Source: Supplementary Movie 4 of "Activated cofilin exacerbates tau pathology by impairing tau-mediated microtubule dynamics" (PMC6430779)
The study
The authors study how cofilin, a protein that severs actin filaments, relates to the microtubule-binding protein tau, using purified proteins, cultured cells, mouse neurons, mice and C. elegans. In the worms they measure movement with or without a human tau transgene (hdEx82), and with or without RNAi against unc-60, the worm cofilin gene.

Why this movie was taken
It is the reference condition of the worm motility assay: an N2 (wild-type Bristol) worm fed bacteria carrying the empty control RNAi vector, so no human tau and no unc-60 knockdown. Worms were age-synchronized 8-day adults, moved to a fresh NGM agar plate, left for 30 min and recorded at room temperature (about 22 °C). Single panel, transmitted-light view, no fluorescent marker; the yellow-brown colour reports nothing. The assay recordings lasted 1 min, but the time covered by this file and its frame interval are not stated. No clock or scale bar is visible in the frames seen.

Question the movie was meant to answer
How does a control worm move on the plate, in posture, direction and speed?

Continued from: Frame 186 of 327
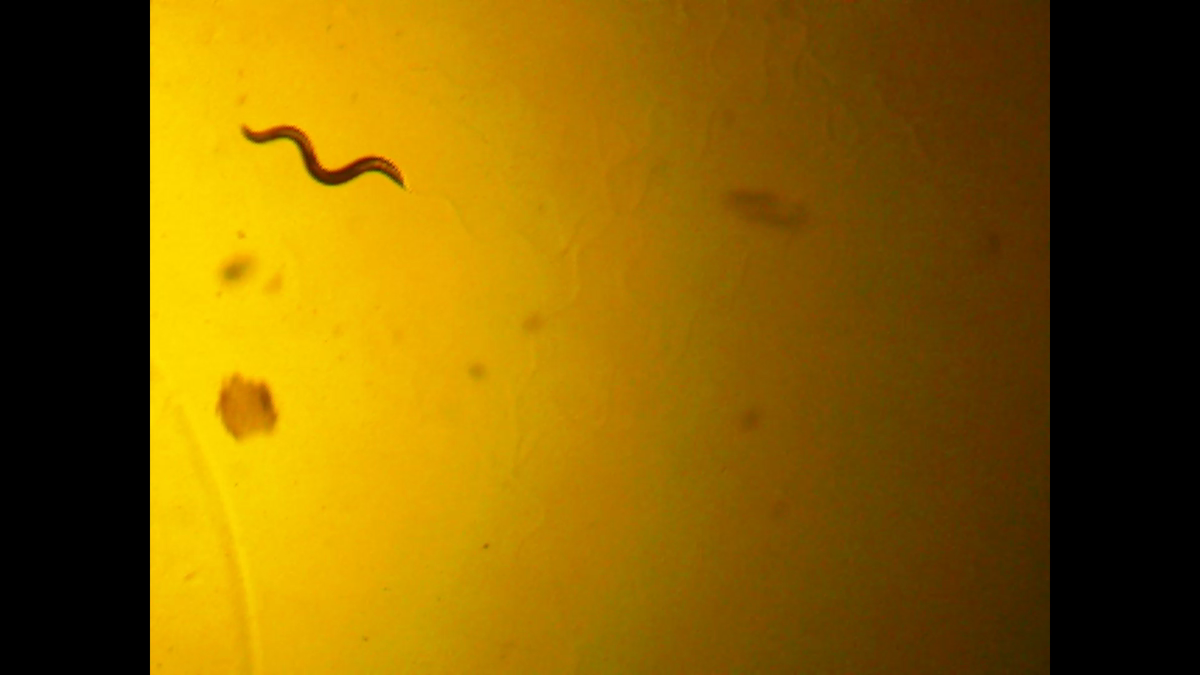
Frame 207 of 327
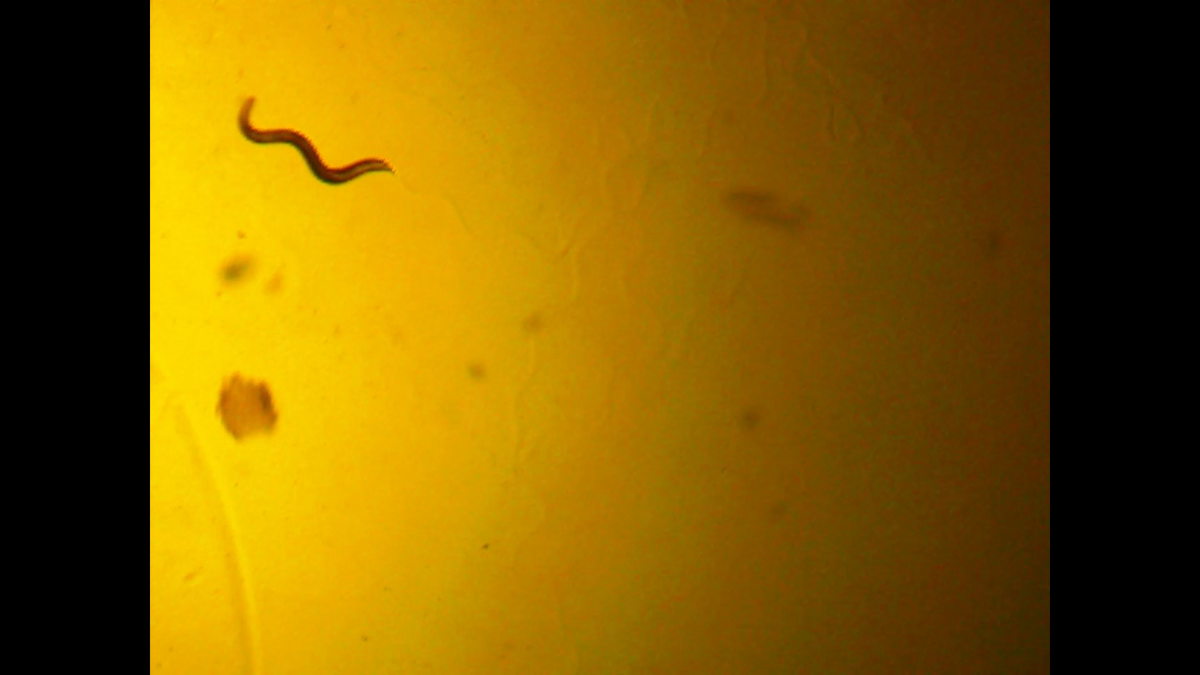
The worm keeps crawling forward and its head commits to the new half-wave, so the small hook at the end of the last interval was the crossover itself and not a brief nose swing. Flexion deepens until the nose points across the line of the neck and slightly back. The head then extends and the tight hook lengthens into a rounder curve, without clearly relaxing or switching sides. Muscle on the inside of this curve is probably still contracting while the opposing side stays inhibited.

The head now lies at roughly a right angle to the neck. If the following half-waves do not balance this deep bend, the track will curve that way; steering is possible, but one half-wave cannot show it.

The neck bend flattens slightly while the mid-body bend barely moves on the agar, and the tail slides further out of its last curve. The body gains only about a tenth of its length in 21 frames, the slowest interval so far at about a quarter below the last one, though without pause or reversal. The bending wave also travels more slowly while the head holds its deep flexion; whether one causes the other cannot be told from a single event.

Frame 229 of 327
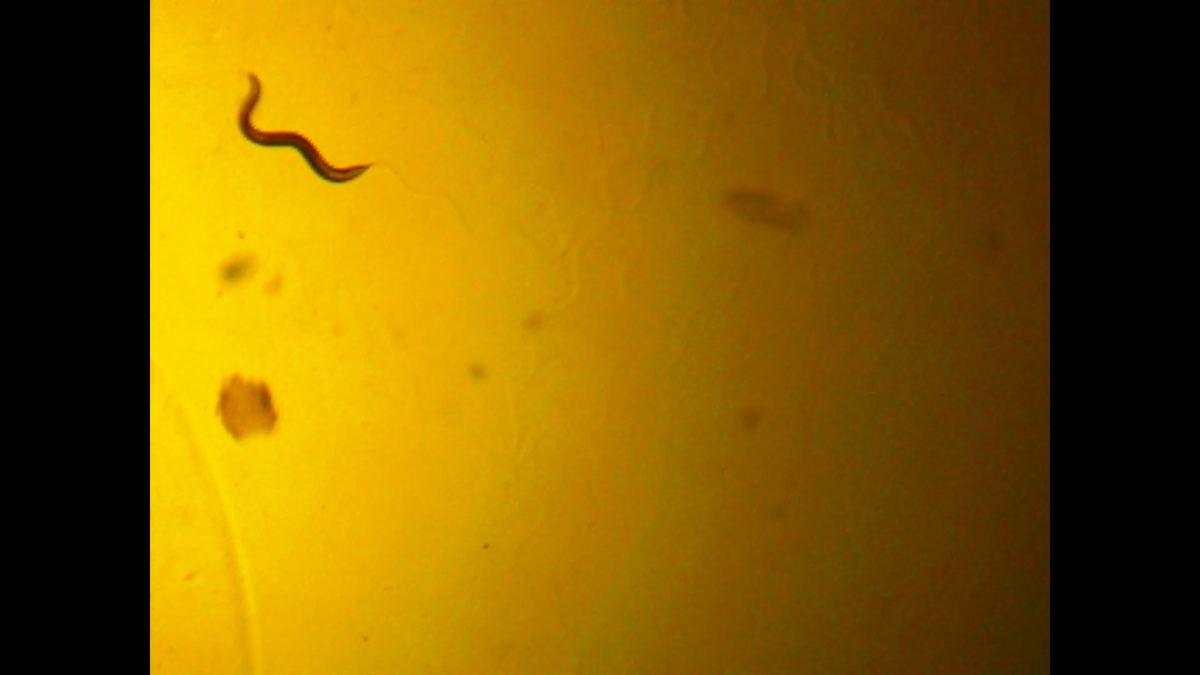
The worm keeps crawling forward and ends the deep head flexion with another switch of sides. The nose first swings further toward the inside of the curve as the bent head advances around it, without any deepening of the bend between head and neck. The head then straightens as it extends, and only at the end does the nose tip across to the opposite side. Muscle on the flexed side is therefore probably relaxing as the opposing set takes over. This half-wave lasted about 45 frames against about 27 for the one before, so the head spends unequal times bent to the two sides and the rhythm is not perfectly even.

The deep bend is now the neck bend, still nearly where it formed on the agar, so the body is set to follow that turn. Whether the new half-wave balances it is not yet clear. The tail leaves its last shallow curve, exposing more groove. The worm gains about an eighth of a body length in 22 frames without reversal, so forward drive has recovered from the slower last interval.

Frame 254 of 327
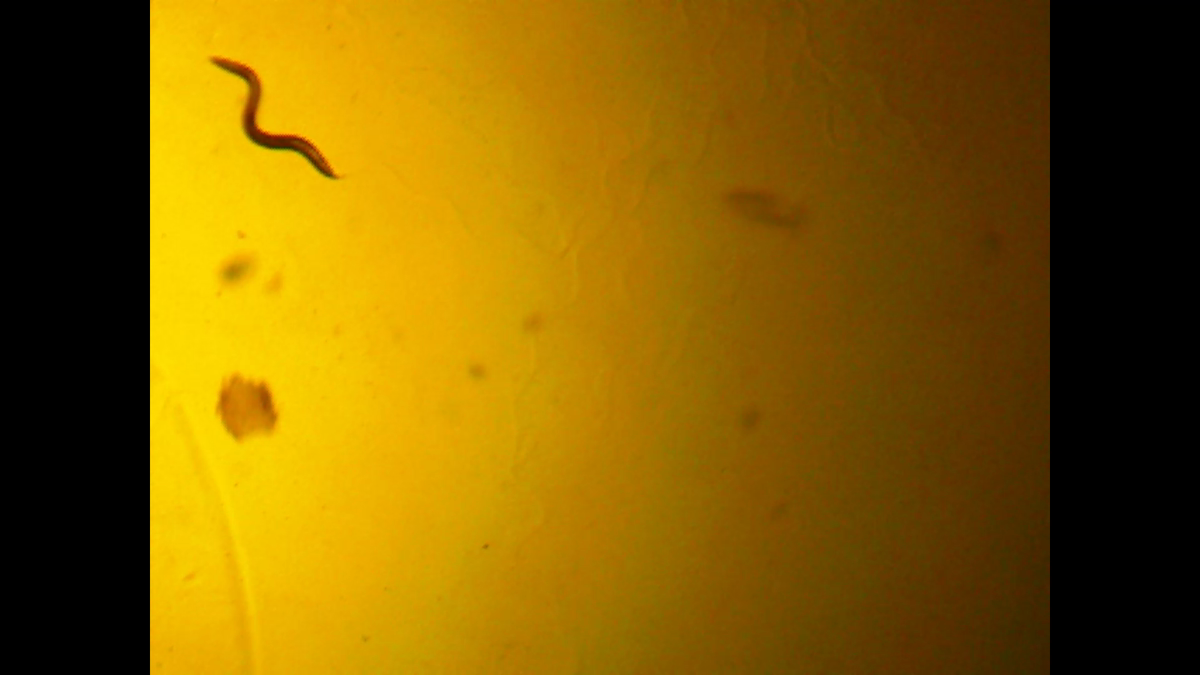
The worm keeps crawling forward and its head commits to a new half-wave, confirming that the slight nose tip last time was the switch of sides. The nose first swings across into a small hook, then the head mainly extends, lengthening this into a rounder curve that opens steadily toward the nose without reversing. This bend points the head roughly back along the earlier line of travel, but at its peak it is about a fifth to a third weaker than the deep flexion, so the two half-waves do not balance. The body axis now lies about 25 degrees from where it lay at the same stage of the previous cycle, rotated toward the inside of the deep flexion. The deep bend therefore looks like the start of a gradual turn, produced by unequal dorsal and ventral bending; whether it is directed steering cannot be told.

The deep bend now lies in the anterior body, still nearly fixed on the agar, and the tail has slid almost wholly out of its last curve, keeping about three bends along the body. The body gains roughly a sixth of its length in 25 frames without reversal, slightly above the recent pace but within the range already seen, so drive has not clearly risen.

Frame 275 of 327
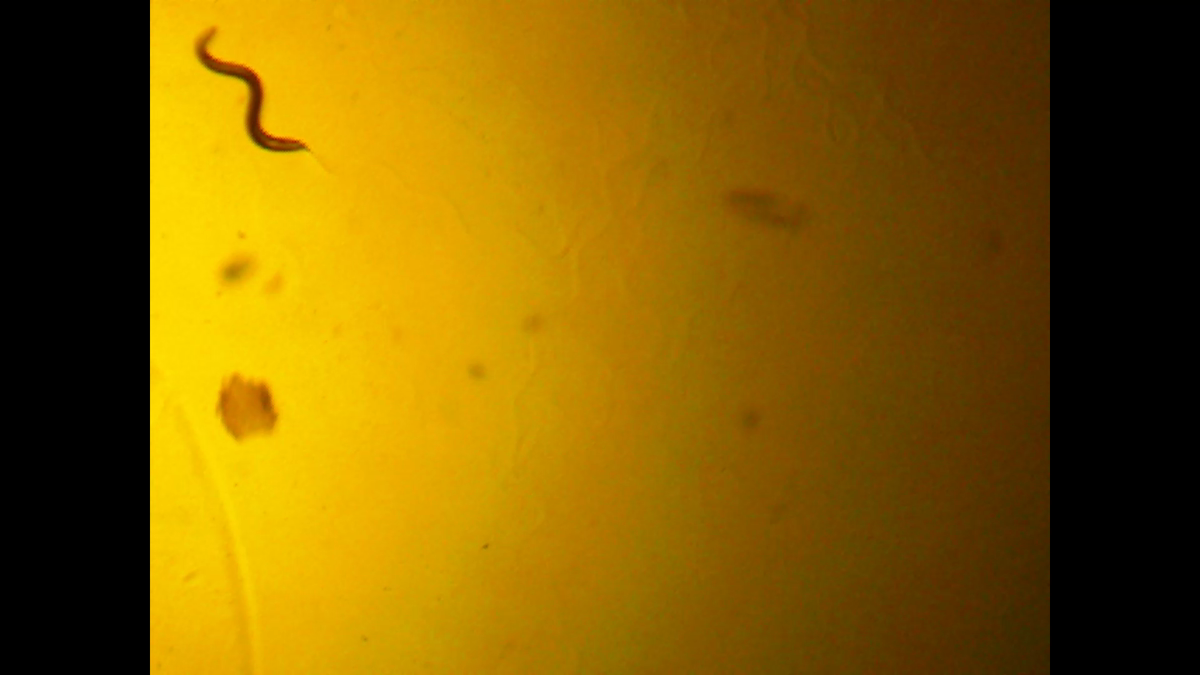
The worm keeps crawling forward and speeds up as its head switches sides. The head first extends with little change, its nose dipping at most slightly. The nose then tips across and, with no clear relaxation, quickly deepens into a hook pointing partly back across the neck. This switch comes about 40 frames after the last, so head muscle activity still alternates between dorsal and ventral sides at about the usual interval up to this point.

The previous head curve is now the neck bend and the deep bend behind it stays nearly fixed on the agar. The body axis keeps rotating toward the inside of that deep bend, now roughly 30 to 35 degrees from its direction before the flexion, so the gradual turn continues.

The body gains about a fifth of its length in 21 frames, mostly in the second half, when it moves about twice as fast as in the previous interval. The bending wave also runs tailward about twice as fast, with the same small slip as before. The pace therefore rises because the wave is faster, not because the worm grips better, perhaps from stronger forward-circuit drive, though the movie shows no trigger.

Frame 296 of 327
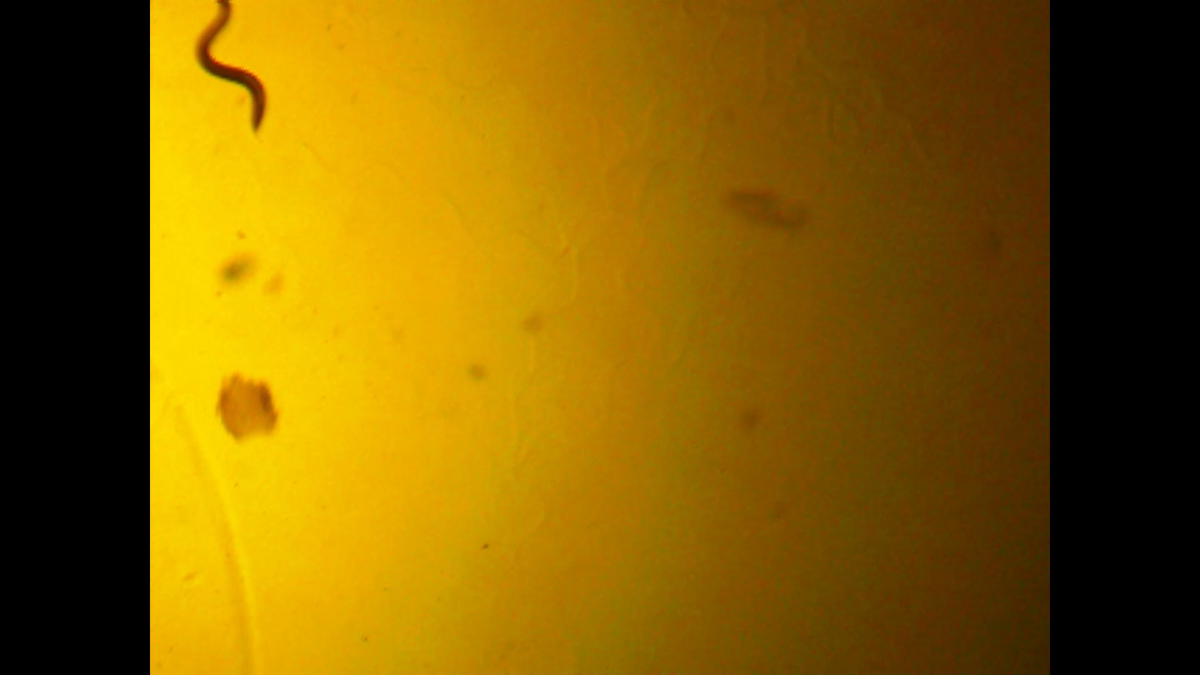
The worm keeps crawling forward, and its neuromuscular wave still advances with little slip, even as the pace rises again. The head lengthens the hook from the last interval into a rounder curve, then around frame 280 the nose tips across to the opposite side, and within a few frames it passes beyond the field. The anterior body behind it curves the new way, so the next half-wave has started. The half-wave just ended lasted only about 18 frames, against roughly 27 to 45 for those before, so the head rhythm has quickened together with the crawling.

The two bends behind stay nearly fixed on the agar. The tail rounds its last curve and slides out of it almost completely, following the path the mid-body took and leaving a groove.

The tail gains roughly a quarter of a body length or slightly more in 21 frames, at a fairly even rate and without reversal. This is about twice the usual pace, and the faster head switching supports a real rise in wave frequency, probably under stronger forward-circuit drive. This 8-day control can therefore raise its speed without losing coordination.

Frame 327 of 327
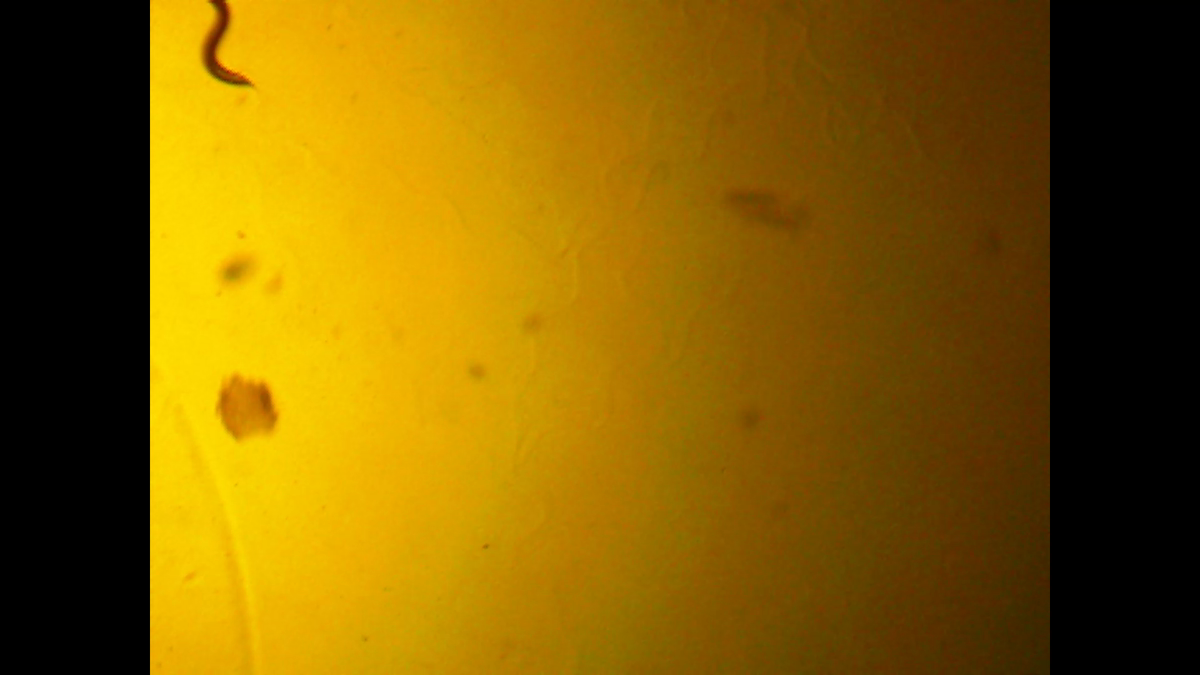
The worm is still crawling forward, but its pace has eased, so the rise in speed looks more like a short burst than a lasting change. The tail gains roughly a fifth to a quarter of a body length over 31 frames, fairly evenly and without reversal. Per frame, that is clearly less than in the last interval and nearer the usual pace. Forward-circuit drive, and with it the wave rate, has probably fallen back; such fluctuations can occur without an evident trigger.

The tail rounds its last curve and leaves it completely, ending where the posterior body had been. The bend ahead stays almost fixed on the agar, so the wave still gives thrust with little slip. The head and much of the anterior body are beyond the field, so head switching can no longer be followed.

Across this movie, the 8-day control sustains coordinated, uninterrupted forward crawling with variable pace, on a path that turns gradually toward one side after the deep head flexion. Absolute speed remains unknown.

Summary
This 8-day adult crawls by alternating dorsal and ventral contraction of its body wall muscles. The head starts each bend. Probably under forward-circuit drive, with motor neurons and stretch feedback, each segment then follows the one ahead. The agar resists sideways slip, so bends stay almost fixed in place while the body slides through them and the tail leaves a groove.

From frame 1 to 327 the worm crawls forward throughout, with no pause or reversal, keeping about three bends until its head leaves the field. The head usually switches sides every 27 to 45 frames (full cycles roughly 65 to 85), but its last visible half-wave, about 263 to 280, takes only about 18. Deep and shallow head bends keep much of their difference as they pass tailward. Pace eases by about a quarter up to about frame 84, recovers by about 166, is slowest during a deep head flexion (186 to 207), roughly doubles between about 260 and 295, then falls back. The tail ends about 1.75 body lengths from its start, having travelled about 2.25 along its path. Times in seconds are unknown.

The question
The movie answers this partly. Posture and direction are clear: the control worm holds a smooth wave without kinked or slack segments and travels head-first (frames 1, 84, 166 and 229). Its path is not straight. Compared at the same stage of the cycle, the body axis turns by about 35 degrees between frames 205 and 277, toward the inside of the deep flexion.

Speed is answered only relatively: tail travel per frame is roughly 40 to 50% higher from 229 to 327 than before, mostly because of the burst. Absolute speed needs a frame interval and scale. The head leaves the field at about frame 285. One worm cannot show the control group's range or any effect of tau or UNC-60.

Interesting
1. The head sometimes flexes, relaxes and re-flexes within one half-wave (clearly at about frames 41 to 61, weakly at 84 to 109). This could be a faster head rhythm nested in the body wave; in other work SMD neurons drive such head casts, which become rarer when the body wave speeds up (PMC7014571). The flexions are fairly certain, their source a guess. Calcium imaging or silencing of these neurons, with curvature tracking, would test it.

2. Pace doubles without visible trigger, then falls. During the rise the bending wave speeds up in proportion, slip stays near a tenth, and the head switches sooner, so wave frequency changed and grip did not. I am confident of that, less of its cause. Tracking wave frequency and AVB or RIB activity in many aged worms would test it.

3. The turn follows one half-wave that was longer and deeper than its neighbours and was answered by a weaker opposite bend. Unequal dorsal and ventral bending would produce this. SMDD neurons help control head steering in other work (PMC6010301), but whether this turn is steering or chance is a guess. Longer tracks, with dorsal and ventral sides identified and bending compared with and without a chemical gradient, could separate these.

